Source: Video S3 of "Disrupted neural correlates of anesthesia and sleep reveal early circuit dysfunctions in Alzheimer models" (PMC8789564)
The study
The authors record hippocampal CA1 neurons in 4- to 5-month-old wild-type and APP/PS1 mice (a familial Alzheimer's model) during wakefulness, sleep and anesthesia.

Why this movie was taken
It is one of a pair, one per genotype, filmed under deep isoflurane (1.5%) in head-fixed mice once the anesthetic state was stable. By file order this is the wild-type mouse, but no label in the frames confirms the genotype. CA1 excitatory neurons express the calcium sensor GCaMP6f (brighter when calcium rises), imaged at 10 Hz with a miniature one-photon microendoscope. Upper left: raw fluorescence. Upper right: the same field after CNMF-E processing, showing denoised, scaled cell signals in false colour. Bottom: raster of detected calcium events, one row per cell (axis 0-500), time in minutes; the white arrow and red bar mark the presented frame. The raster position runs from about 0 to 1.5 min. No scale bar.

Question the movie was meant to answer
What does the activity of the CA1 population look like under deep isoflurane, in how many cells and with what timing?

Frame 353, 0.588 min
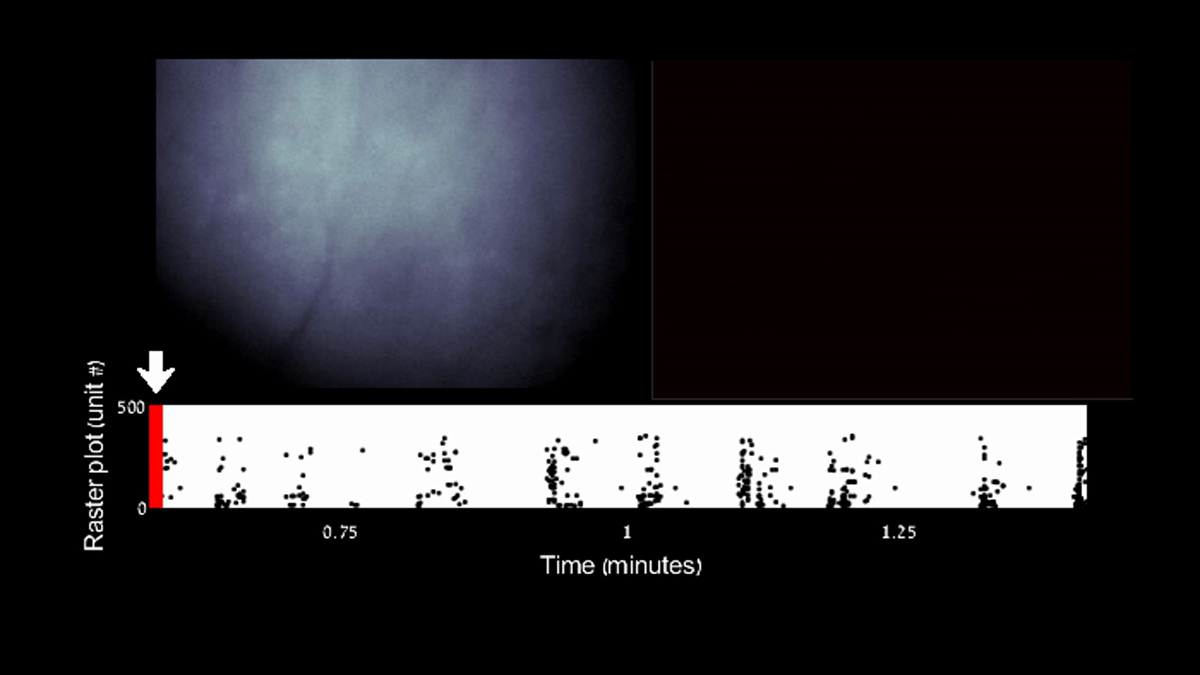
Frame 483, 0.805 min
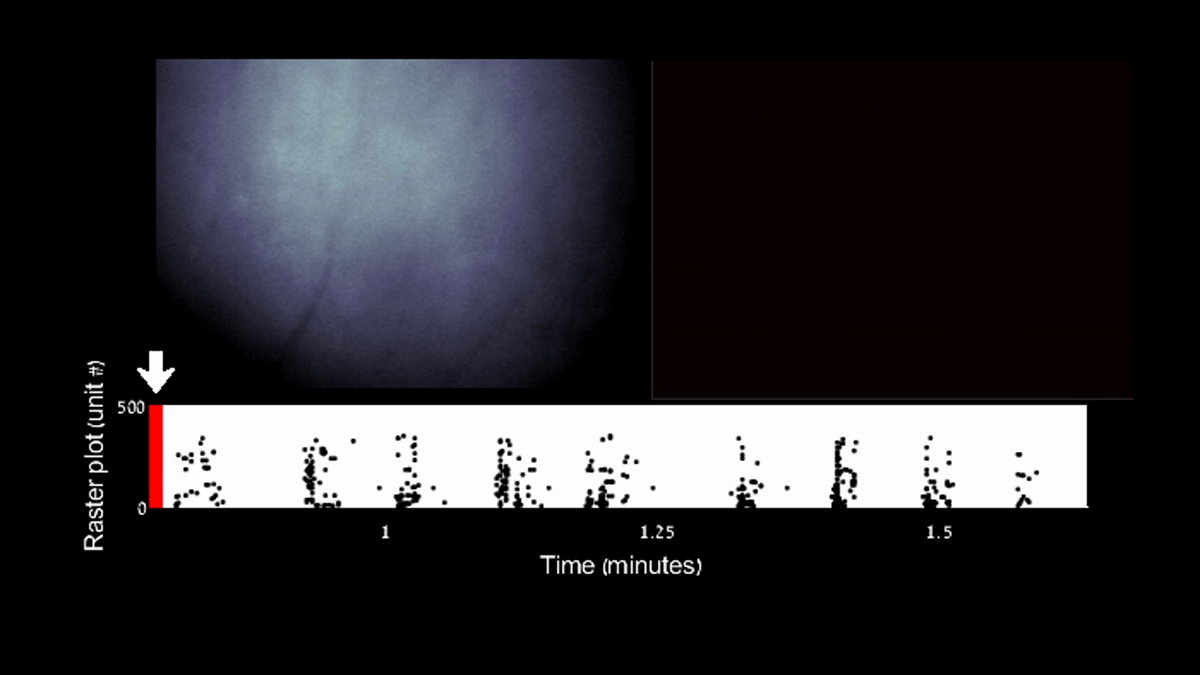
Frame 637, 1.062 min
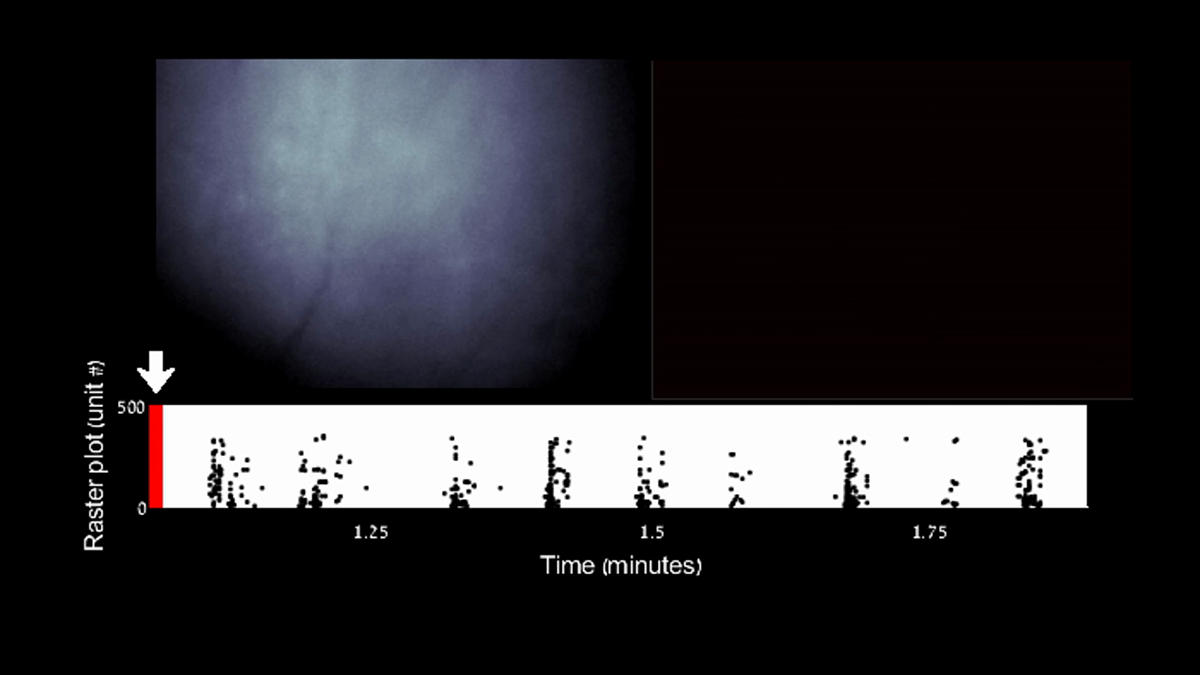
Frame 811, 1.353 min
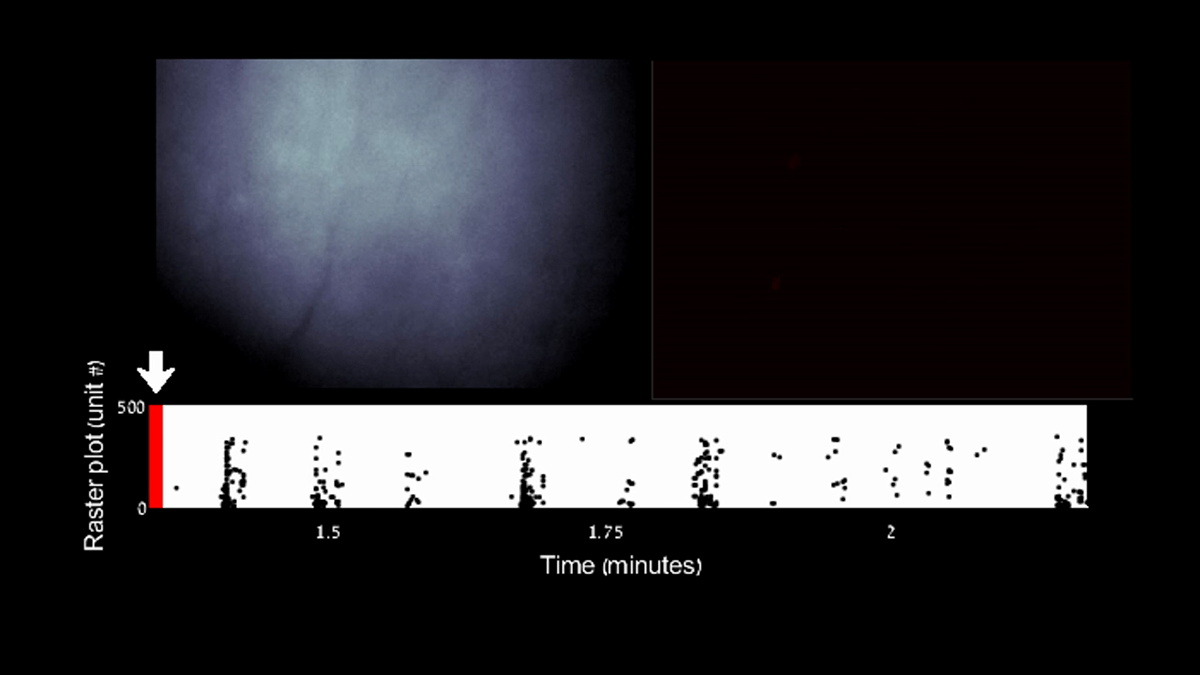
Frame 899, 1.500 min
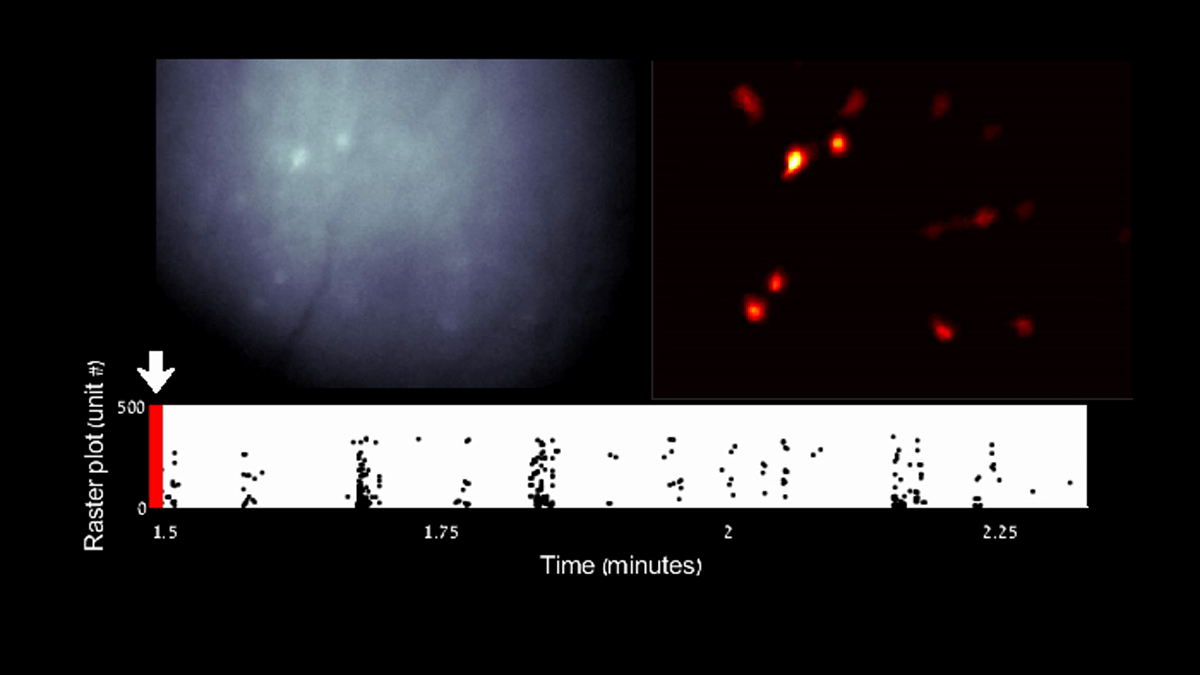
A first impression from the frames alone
Volleys look like packets of two or more pulses about 0.6 to 1.2 s apart. The notes describe recruitment as staggered. Close up, many clusters are not smeared evenly: a first vertical column of events is followed by a thinner second column after roughly 0.6 to 1.2 s, with fewer events between. This would explain why early and late members are largely different, as each pulse recruits its own subset. It suggests a rhythm near 1 Hz nested inside the 3 to 8 s volley cycle. Established work describes cortical slow oscillation near 1 Hz and hippocampal activity following it under some anesthetics, so a nested input is plausible, but no electrical recording confirms it here. The spacing is estimated by eye.

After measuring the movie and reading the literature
Some anesthesia bursts contain several uneven pulses
In one movie of a mouse under deep isoflurane, about 12 of 28 hippocampal activity bursts split into two or more pulses roughly 0.4 to 1.4 seconds apart, but no steady one-per-second rhythm was demonstrated, and successive pulses could not be shown to use different cells.

Deep isoflurane produces burst suppression: silence broken by short bursts. The source paper filmed CA1 in this state. The reader saw volleys split into pulses 0.6-1.2 s apart and inferred a rhythm near 1 Hz, each pulse recruiting its own cells. I rebuilt the raster at 0.1 s resolution and tested these claims separately.

What is missing comes first. No field potential accompanies this file, so the cause is untested. I did not run a surrogate that shuffles whole pulses, nor one for LFP lobes, and Figs 5, S8 and S9 were not opened.

Splitting exceeds chance over the population of volleys but holds for a minority individually. Peaks number 43 in 27 volleys, against 33.5 after 0.3 s jitter, and the excess survives removal of same-row repeats. Yet only 6 of 27 volleys are multimodal alone, including four of the six the reader named; about 40% of the extra peaks could be chance. Volleys with two or more pulses number 12 of 28 at one setting and range from 4 of 26 to 19 of 29 across settings. Three volleys show separate bumps in raw fluorescence by eye.

The rhythm is not supported. Volleys aligned to their first peak show no second hump, although simulated 1 Hz packets are found in 72-99% of runs. Some evidence leans the other way: pair lags are in excess at 0.9, 1.1 and 1.2 s, though not at 1.0 s, and coarse peak detection gives intervals near 1 s, from 4 to 13 intervals. A loose rhythm is not excluded. Distinct subsets are not shown: overlap is 0.285 between pulses of a volley and 0.292 between volleys, n=15, at coarse row resolution.

The likely explanation is ordinary. Fig. 4A shows parallel CA1 LFP bursts with sub-lobes, though one dense volley sits on an almost flat LFP. In the hour-long wild-type LFP movie 96 of 242 bursts have several lobes, more slowly spaced than the calcium pulses. The nearest paper opened, PMC7835516, shows isoflurane bursts in rat neocortex as trains of several waves. That CA1 pulses follow such waves is inference.

The APP/PS1 imaging movie repeats the clumping but not the spacing: its excess lies at 1.5-1.7 s. What remains new is a description of this structure in CA1 cells of one mouse, a modest extension. Simultaneous cortical and CA1 recording would decide the cause.

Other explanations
1. A regular ~1 Hz oscillation nested in each volley (0.12). For: lag excess around 0.9-1.2 s; coarse detector settings give about 1 s with CV 0.16-0.26 (n=4-13); APP/PS1 LFP interval median 0.97 s. Against: no aligned hump, where simulated 1.0 +/- 0.1 s packets are detected in 99% of runs, or 72% if only 12/28 volleys carry them; no lag excess at 1.0 s itself. Not excluded: a looser rhythm or one in few volleys. WT LFP envelope autocorrelation had no peak, but its detrending suppresses ~1 s lags and it had no positive control, so it counts little.
2. Smooth volleys with chance gaps (0.12 as full account). For: 21 of 27 not multimodal; about 40% of extra peaks expected from jitter. Against: total peak count.
3. CNMF-E/foopsi splitting one transient (0.05). For: same-row repeats are common (985 to 624 on merging). Against: effect survives merging; raw bumps by eye.
4. Motion or respiration (0.05). Mean breathing at 1.5% isoflurane is about 100/min (Fig. S7E). For: displacement correlates with events, r=0.55; bright cells biasing registration is my inference, untested. Against: displacement SD 0.05-0.09 display px, no spectral peak near 1.6 Hz.
5. Each pulse recruits its own subset (reader's sub-claim). Not supported, not excluded: row overlap 0.285 in the same volley vs 0.292 between volleys, difference CI -0.08 to 0.06, n=15 pairs; image correlation 0.30 vs 0.20, difference CI -0.04 to 0.26, n=12. Rows are resolved only to several cells and dense rows were left out.

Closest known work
Nearest: PMC7835516 (opened at passages), widefield calcium imaging of isoflurane burst suppression in rats. Plots waves per burst and inter-wave intervals within bursts; later waves have their own onset site and pattern and often stay local. Same: several waves within one burst. Different: neocortex, rat, population signal. I did not obtain its interval values, so spacing cannot be compared. Left as new: the same kind of structure in single CA1 cells of one mouse, unquantified in the source passages read.
PMC8016109 (opened at passages): CA1 LFP, units and calcium under isoflurane; power peaks at 0.1-0.2 Hz, units lock to 0.1-0.5 Hz. Same: slow CA1 volley cycle. Different: no intraburst pulses in passages read; ~1 Hz coupling is given for MMF, not isoflurane.
PMC13333928 (opened at passages): mouse cortex-wide imaging of isoflurane bursts; burst neurons peak in the first 20-40% of the burst and recruitment varies. Different: cortex; no pulse trains in passages read.
PMC8964694 (abstract opening only; not opened): CA1 two-photon data under isoflurane, a replication dataset.

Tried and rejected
Periodicity: aligned histogram and per-volley autocorrelation show no second peak; the aligned test has 99% power for a rhythm in all volleys, 72% if in 12/28, and only 11% for irregular packets, so it speaks to rhythm, not to splitting. High-passed raster autocorrelation: no ~1 s peak in this movie; humps at about 1.3-2 s in the APP/PS1 and both awake movies, so the measure is not specific. Distinct subsets: not distinguishable from control. Motion/respiration: tiny displacement and no breathing peak, but r=0.55 with events is unexplained by test. LFP extraction failed once for memory, redone. Six searches gave no direct report of CA1 intraburst timing under isoflurane; not exhaustive. Genotype is inferred from file order and low activity matching Fig. 4A.

